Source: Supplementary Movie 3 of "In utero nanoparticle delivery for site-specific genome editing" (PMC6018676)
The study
The authors give biodegradable polymer (PLGA) nanoparticles to mouse fetuses before birth, either into the vitelline vein or into the amniotic cavity, and test where the particles go, whether delivery is safe, and whether particles carrying gene-editing molecules can treat a mouse model of β-thalassemia.

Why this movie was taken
It documents the intra-amniotic injection procedure. The pregnant C57BL/6 (B6) mouse is anesthetised and the uterus exposed through a midline incision. Nanoparticles about 200 nm across, loaded with the dye coumarin 6 (green), are injected; they carry no editing molecules as described. The matching figure panel gives the age as E16.5. The stated method is 20 µl of a 9 mg/ml suspension per fetus; a glass micropipette (tip about 60 µm) is described for the vein injections and is probably the tool here too. Single-panel fluorescence stereomicroscope view; green reports the dye-loaded particles. No clock or scale bar is visible in the frames supplied, and frame interval and playback speed are not stated.

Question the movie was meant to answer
Where does the green suspension go during an injection aimed at the amniotic cavity?

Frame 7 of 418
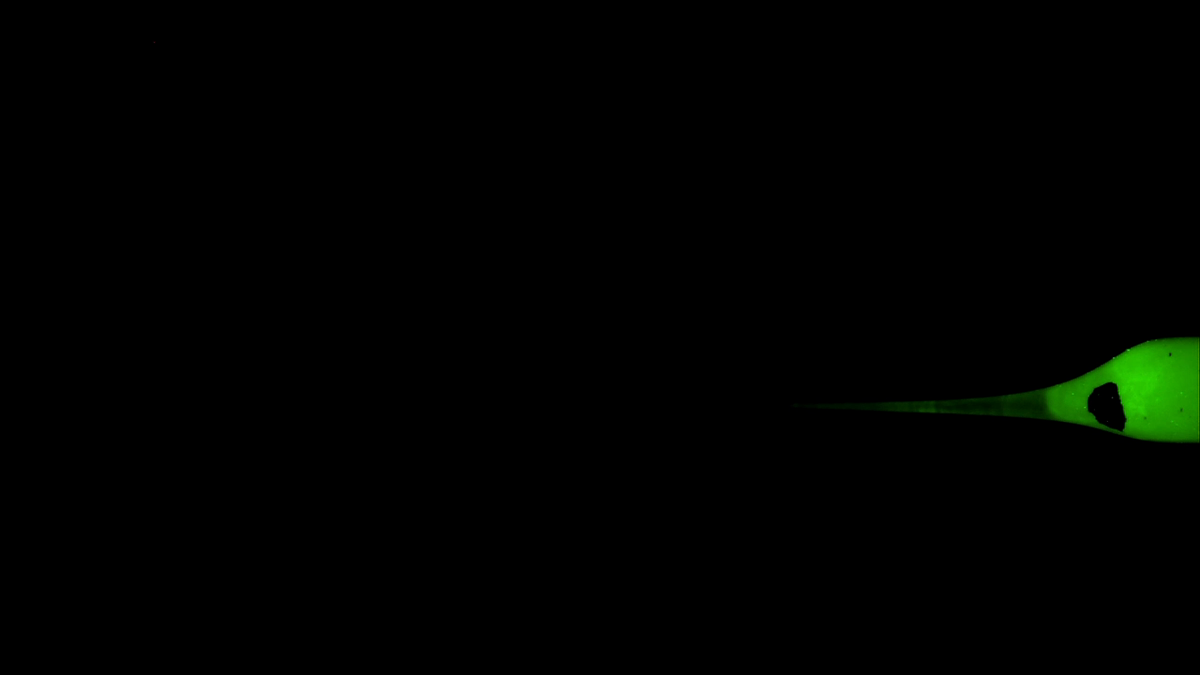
The system is a mouse fetus, about E16.5, floating in amniotic fluid inside the amnion, which is wrapped in turn by the yolk sac and the uterine wall. The amniotic fluid bathes the skin and communicates with the mouth and airway. In late-gestation mammals, swallowing and fetal breathing movements can carry it toward the gut and lungs, so particles placed there could reach those epithelia without first entering the blood, unlike a vitelline-vein injection. The PLGA particles, about 200 nm across, should stay suspended and spread mainly with the fluid, since diffusion at that size is slow. Coumarin 6 reports where the dye load is, not uptake into cells or editing. The injection tests whether the suspension enters the amniotic cavity and stays there, or leaks out or lodges in tissue or membranes.

At this point nothing has been delivered: all detectable dye lies in the pipette, dense in the shaft and ending sharply at its shoulder, with only faint signal along the taper, probably a thin film or little suspension. The dark patch in the shaft is probably an air bubble or a mark on the glass. The fetus and uterus are invisible because they carry no detectable dye, so their position cannot be judged yet.

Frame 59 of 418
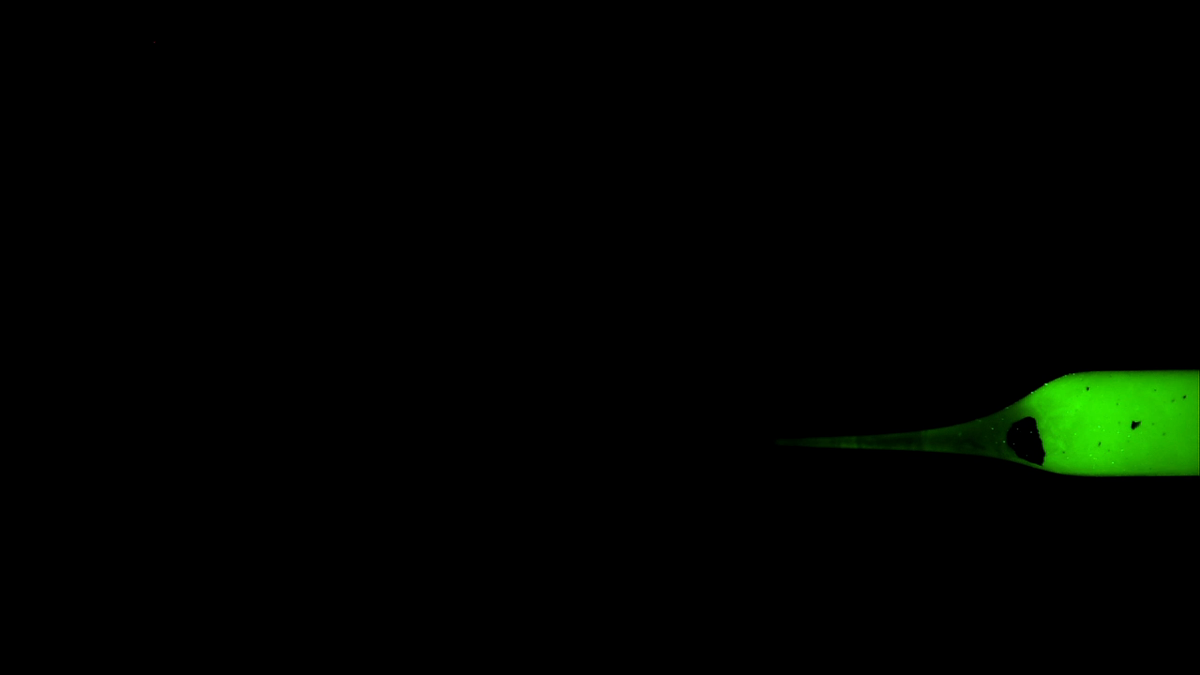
The pipette is probably entering the uterine wall. The glass moves forward steadily, but its visible tip advances less than half as far and now ends more bluntly, so the far end of the taper is disappearing, as it would inside tissue that blocks the dye signal. Fading of the thin dye film could add to this, and the membranes themselves are unseen.

As this begins, the particle suspension retreats up the pipette. Its sharp front blurs around frames 23-24, falls back to the dark patch within a few frames, slips a little past it and then stays near there. The blurred edge fits clear liquid entering through the tip and mixing with the suspension. That liquid could be amniotic fluid, pushed in by cavity pressure or drawn in by slight suction, but the frames cannot identify it.

No dye appears outside the glass, so delivery has not visibly started. The patch keeps its place on the glass while the front passes it, which favours a surface mark over a free bubble.

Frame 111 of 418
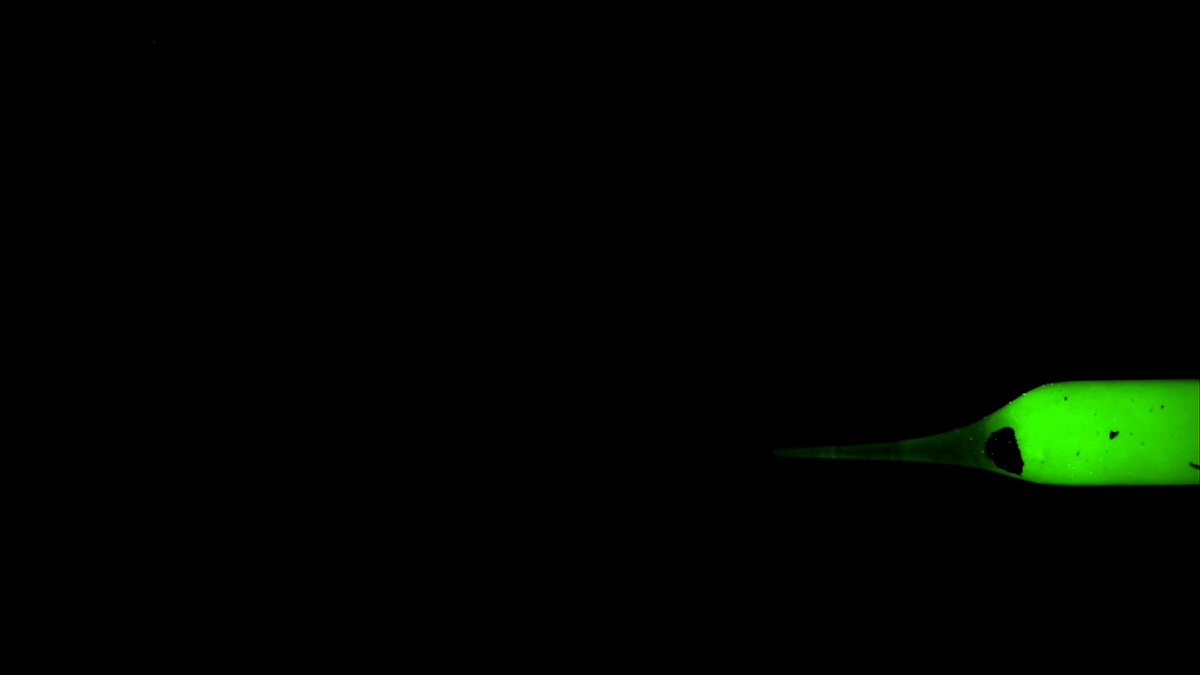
The particle suspension has stopped retreating and is held near the pipette shoulder, so pressure inside the glass now roughly balances the pressure at the tip. Its front stays beside the dark patch, while the suspension just behind it loses its mottling and becomes brighter and more even. Residual mixing with the liquid that entered earlier probably explains this, perhaps with a very slight forward creep.

The glass advances a little further, then eases back slightly. During the first part the visible taper still shortens, as expected if tissue is covering the tip. After that its visible end moves with the glass in both directions. The wall may be gripping the pipette and moving with it, or the end may simply be where the dye film becomes undetectable, so penetration of the uterus and amnion remains unproven.

No dye appears beyond the glass. Delivery into the amniotic cavity has still not visibly begun, and no leak is detectable.

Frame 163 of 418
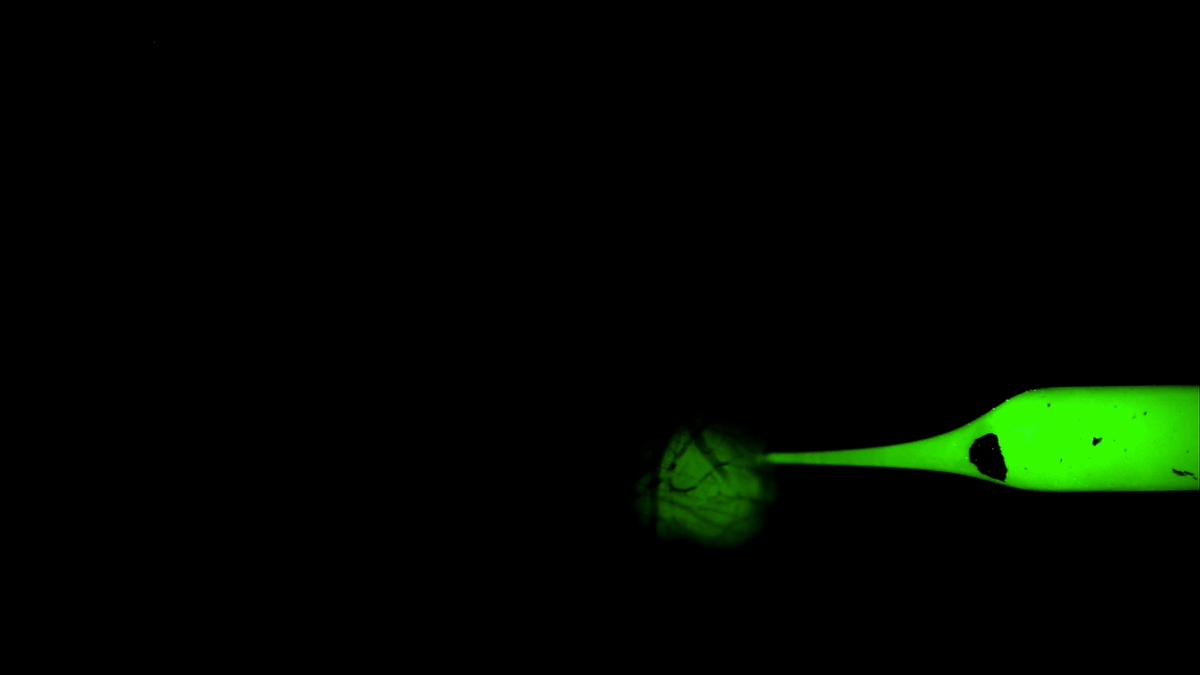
Injection has begun, and the particle suspension is pooling beneath a vascularised tissue layer. Pressure in the pipette now exceeds that at the tip: the suspension first refills the taper, then dye appears beyond the visible glass, initially across a dark gap. That gap supports the earlier idea that tissue hides the true tip, so the glass has entered the conceptus or its coverings.

The pool expands quickly, then more slowly while still brightening, as expected if fluid is filling and deepening a limited space. Dark, branching lines keep their pattern as dye spreads around them. They are probably blood vessels of the yolk sac or uterine wall, whose haemoglobin absorbs light in front of the dye. They stay dark, so there is no visible sign of particles filling them.

This fits delivery into the amniotic cavity, but a pocket between membranes or fetal tissue would also hold a rounded pool. No stream escapes back along the glass.

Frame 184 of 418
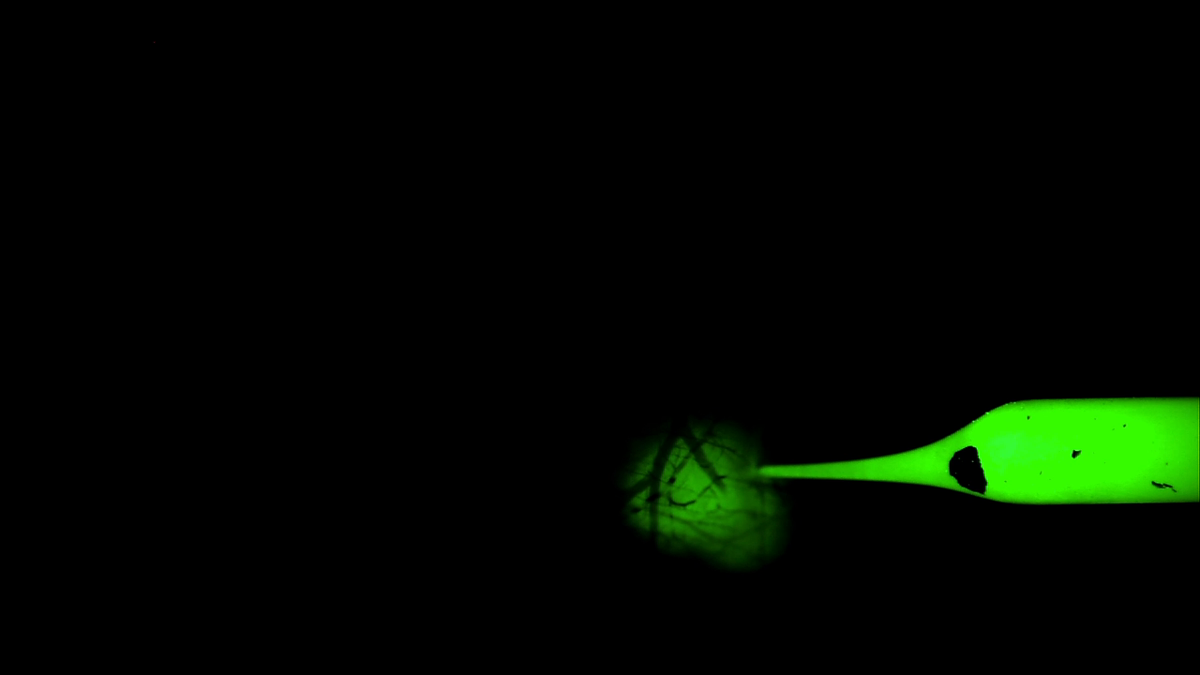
The particle suspension is still filling the space beneath the vascularised layer, with no sign that inflow is easing. The pool's edge advances more slowly than in the first burst, but its area grows by about 40% and its total signal by about 60%, at least as fast per frame as before, so the space is probably deepening as well as widening. It extends most clearly on the side away from the upper vessels and back beneath the pipette's entry point. An uneven, lobed advance like this fits injected fluid being pushed into whatever room exists between the fetus and its membranes. The fetus itself is unseen, so a membrane pocket remains possible.

The larger branching vessels now stand out more sharply, probably because more dye lies behind their light-absorbing blood. They remain dark, so there is still no sign of vascular filling.

The glass advances along its axis and its visible taper shortens, yet the vessels do not follow it inward. They shift only sideways, across the glass and together with it. The tip is therefore probably sliding deeper through the wall while the wall follows the sideways drift. Dye reaching back past the visible end of the glass stays continuous with the soft-edged pool and does not track along the shaft, which favours spread under the wall over an external leak.

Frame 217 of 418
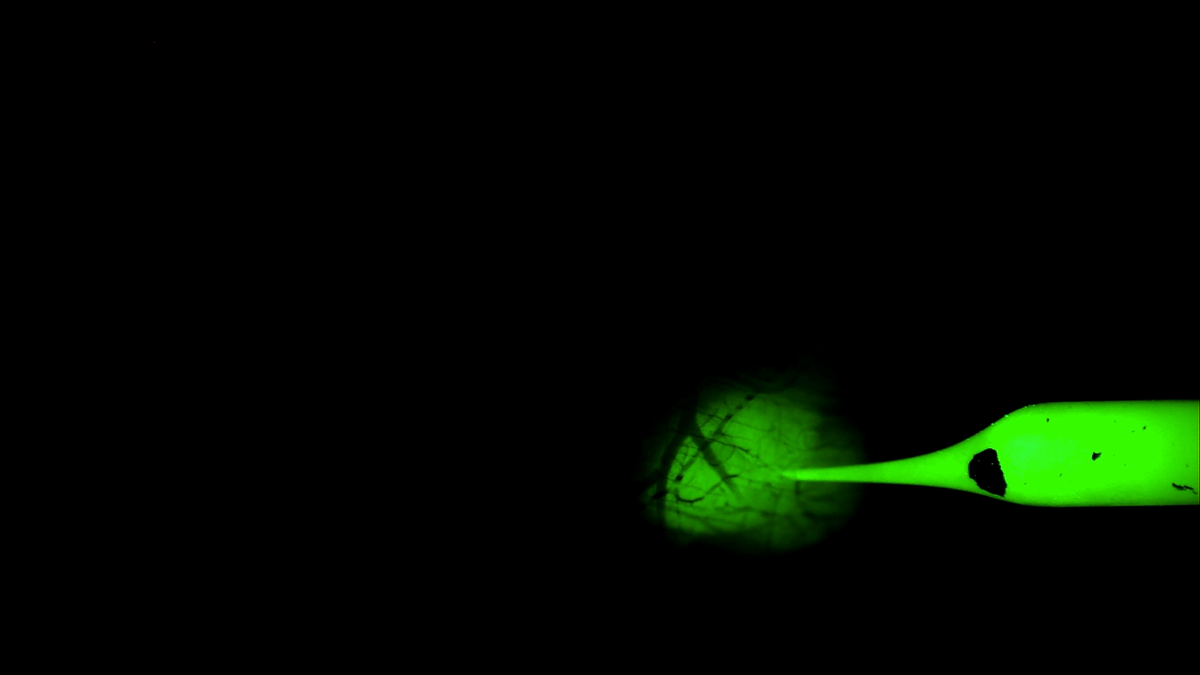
The particle suspension is now filling the space back beneath the pipette's entry point. The pool first widens slowly. From about frame 200 it gains signal two to three times faster, sending a fainter layer under and around the taper, which brightens until dye lies on both sides of the glass. Inflow is probably pushing suspension into a thinner or deeper part of the same space, perhaps around a fetal contour or membrane fold.

Dark, fine branching vessels cross the newly lit region, so the dye there lies behind the vascular layer. This strengthens the case against a leak over the uterine surface. The vessels still show no filling. A broad, rounded spread suits the amniotic cavity, but a space between membranes could look similar.

The faster filling starts as the glass begins to draw back. Easing the tip away from something it pressed on, or a stronger push from the operator, could each explain this, and the frames cannot separate them. The vessels hardly follow the glass backward and mostly shift across it, so the tip is probably sliding within the wall, with only a weak grip. The pool's growth toward the shaft is therefore mainly spreading dye rather than carried tissue.

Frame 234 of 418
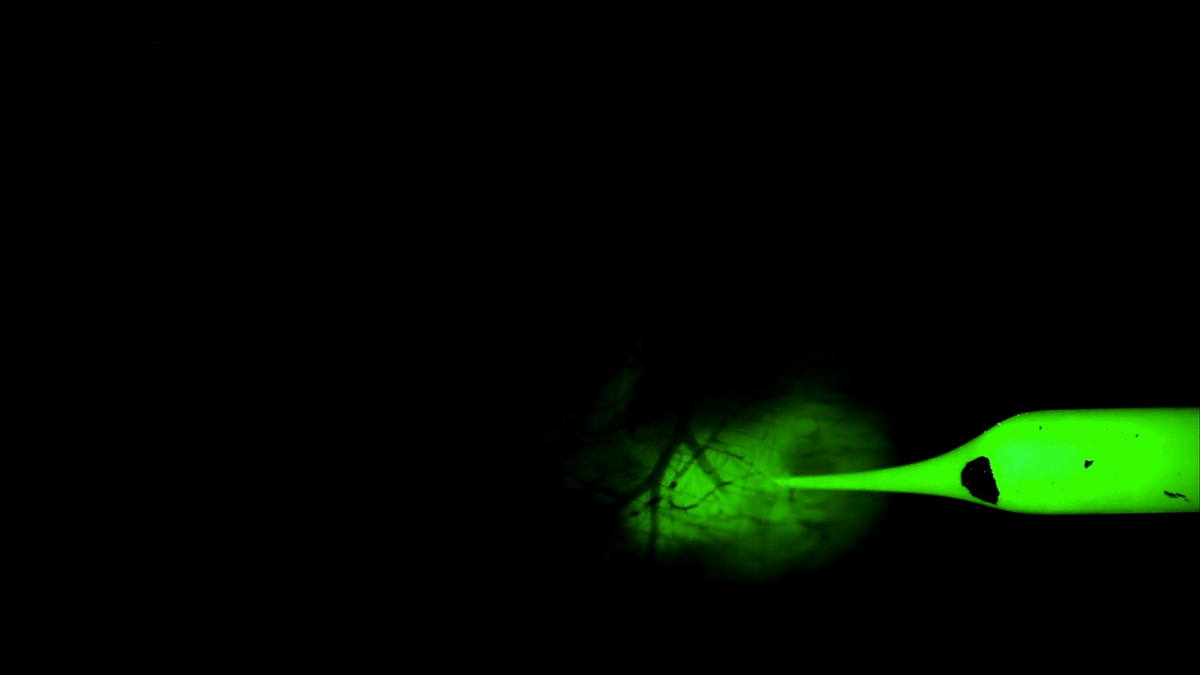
The particle suspension is now escaping the rounded pool and entering space beyond the large branching vessel. The pool first grows a little further under the pipette. Late in the interval a faint, patchy layer appears on the far side of that vessel and quickly extends, including one elongated streak. This spread weakens the idea of a small sealed pocket and favours the amniotic cavity, where suspension could slip around a limb or body contour, though a wider space between membranes remains possible.

As the new layer appears, the original pool dims along its upper side and becomes uneven. Suspension is probably being displaced from there, perhaps as the fetus or wall shifts and narrows the gap, or diluted by mixing with fluid.

The vessels change position and angle more than the slight late advance of the glass would explain, so the wall is probably deforming too. They remain dark, and the streak shows no clear continuity with them, so vascular entry is still unsupported.

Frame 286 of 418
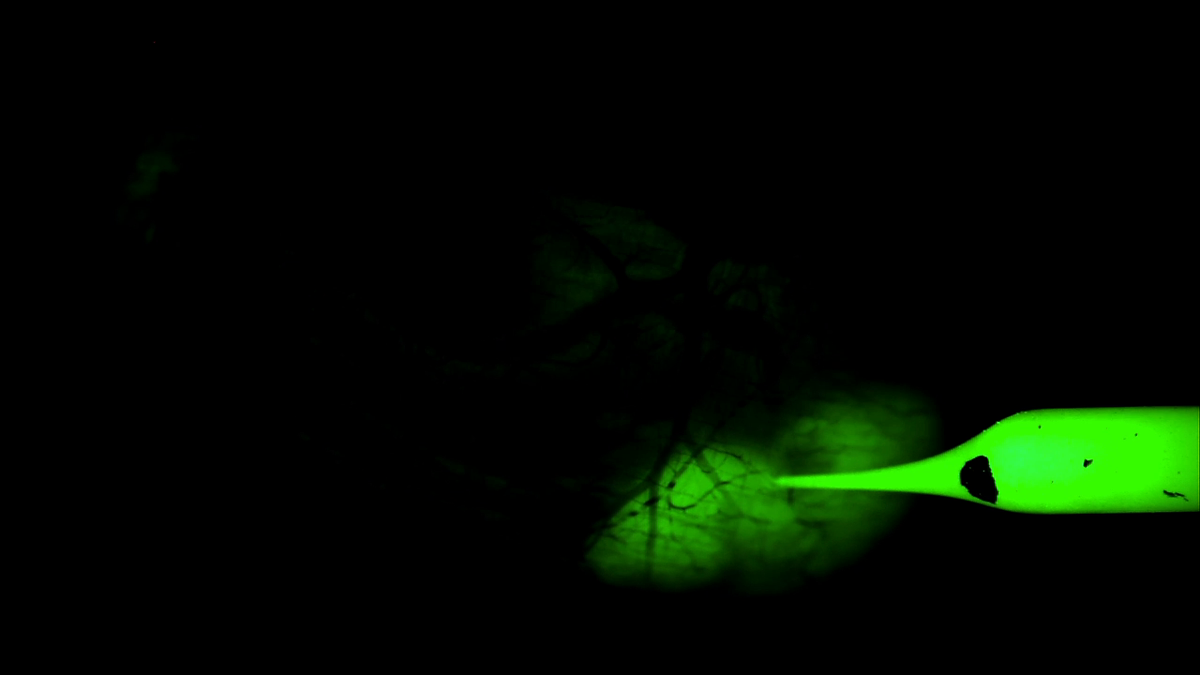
The particle suspension has now spread across much of the conceptus, which makes a small local pocket very unlikely and strengthens the case for the amniotic cavity. The faint far layer first shifts and thins, then rapidly becomes a broad sheet behind a large branching vessel tree, reaching far from the tip. A space between amnion and yolk sac could also carry such a sheet, so the compartment is still not proven.

The sheet then narrows into curved bands and largely fades, leaving weak patches and a separate distant one, while the pool at the tip stays bright. Loss this fast and patchy is probably a thin fluid film being squeezed aside as the fetus or wall moves, with dilution contributing. Bleaching would not redraw the pattern this way. The bands may follow the fetal body contour, though no fetal part is identifiable.

The vessels remain dark throughout, so the spread is through fluid spaces, with no sign of vascular filling.

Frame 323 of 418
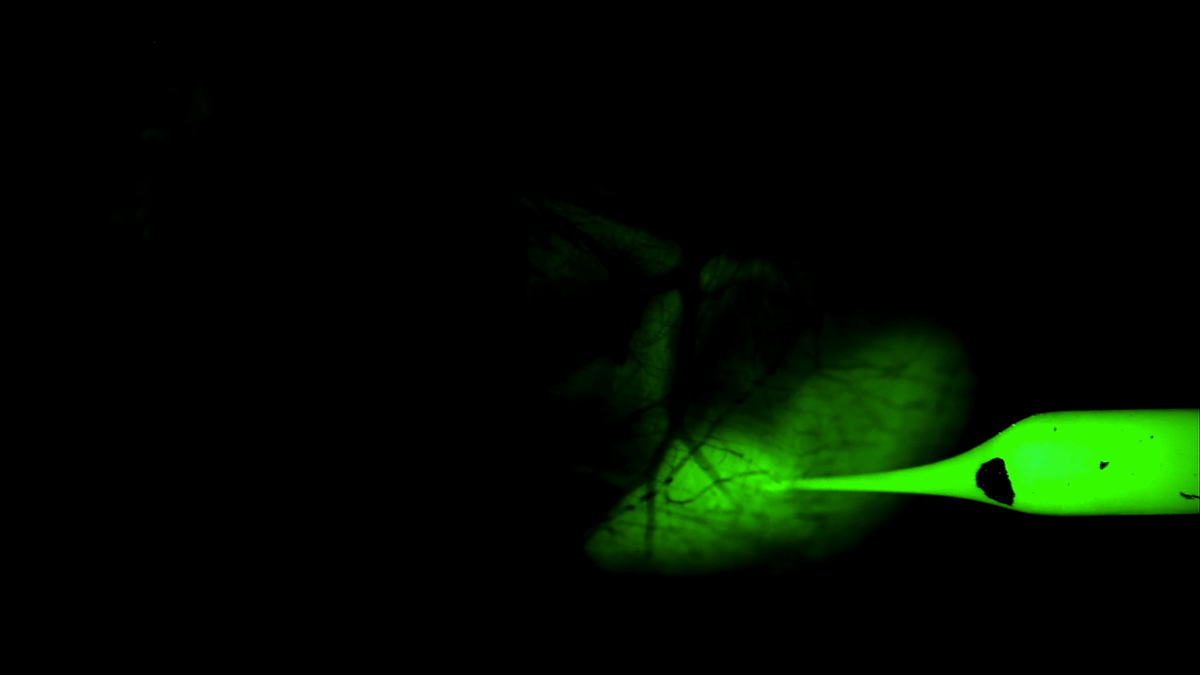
The particle suspension is still collecting around the entry point, mainly in the lobe lying beside and behind the taper. This lobe widens steadily, its dim patch next to the glass fills in, and fine dark vessels cross it throughout, so the dye is spreading beneath the vascular layer. Its outer edge advances further than the glass, which draws back only slightly late on, so continued inflow or displacement from the neighbouring pool probably drives the growth.

The thin far layer behaves differently. It nearly disappears, then returns as shifting patches on either side of the large vessel, brightest at the end, while the most distant patch fades. This reversal supports a fluid film repeatedly squeezed and refilled, and makes simple dilution a weaker explanation. The large vessel also straightens, so the wall is deforming; uterine contraction, fetal movement or handling could each be responsible.

The vessels remain dark. A connected fluid space fits the amniotic cavity, but the membrane boundary is still unseen.

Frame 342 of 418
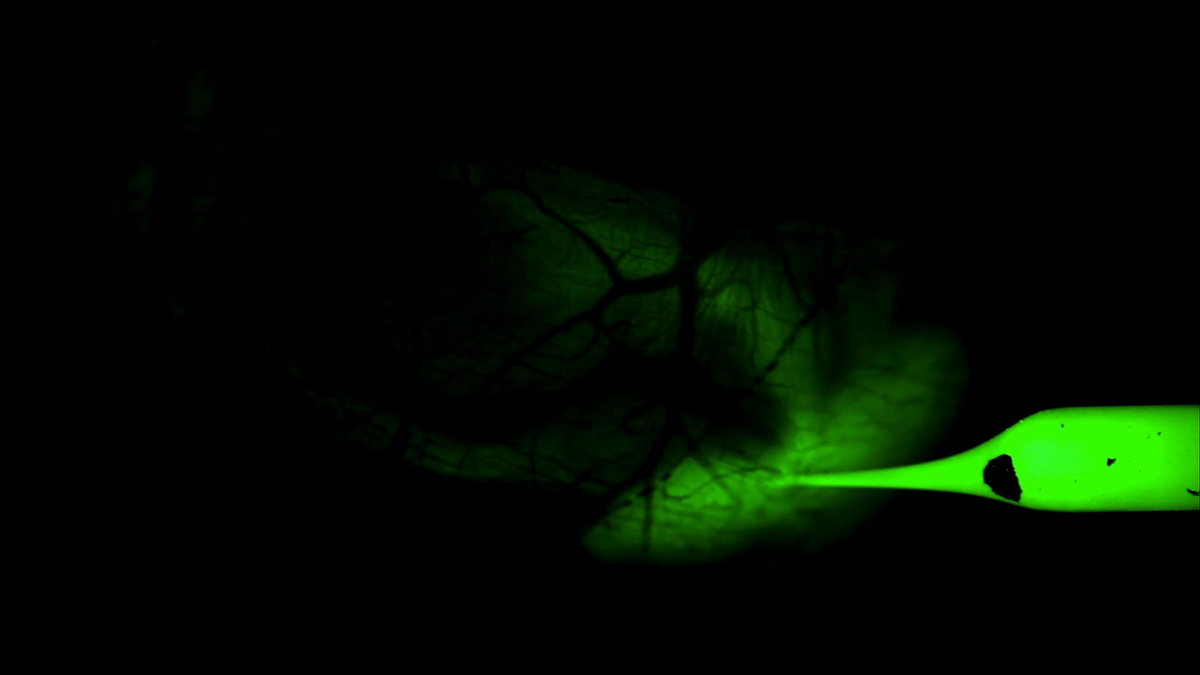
The particle suspension refills the thin space around the probable fetal contour, this time more widely. The film spreads quickly on both sides of the large vessel, then more slowly as a curved band along the far margin of the conceptus, while faint distant patches strengthen late. A broad layer following a rounded outline fits amniotic fluid between the fetus and its coverings, although a space between membranes could also curve this way.

A dye-poor zone meanwhile opens near the tip, crosses behind the large vessel and deepens, while suspension brightens along its edge and spreads around it. The overlying vessels barely change their pattern, so something beneath them is probably displacing the fluid. A fetal part pressing against the wall is the best guess, which favours fetal shifting over wall deformation here.

The lobe beside the taper dims and shrinks slightly, so some of its suspension may be feeding the film alongside any continued injection. The vessels stay dark, with no sign of vascular filling.

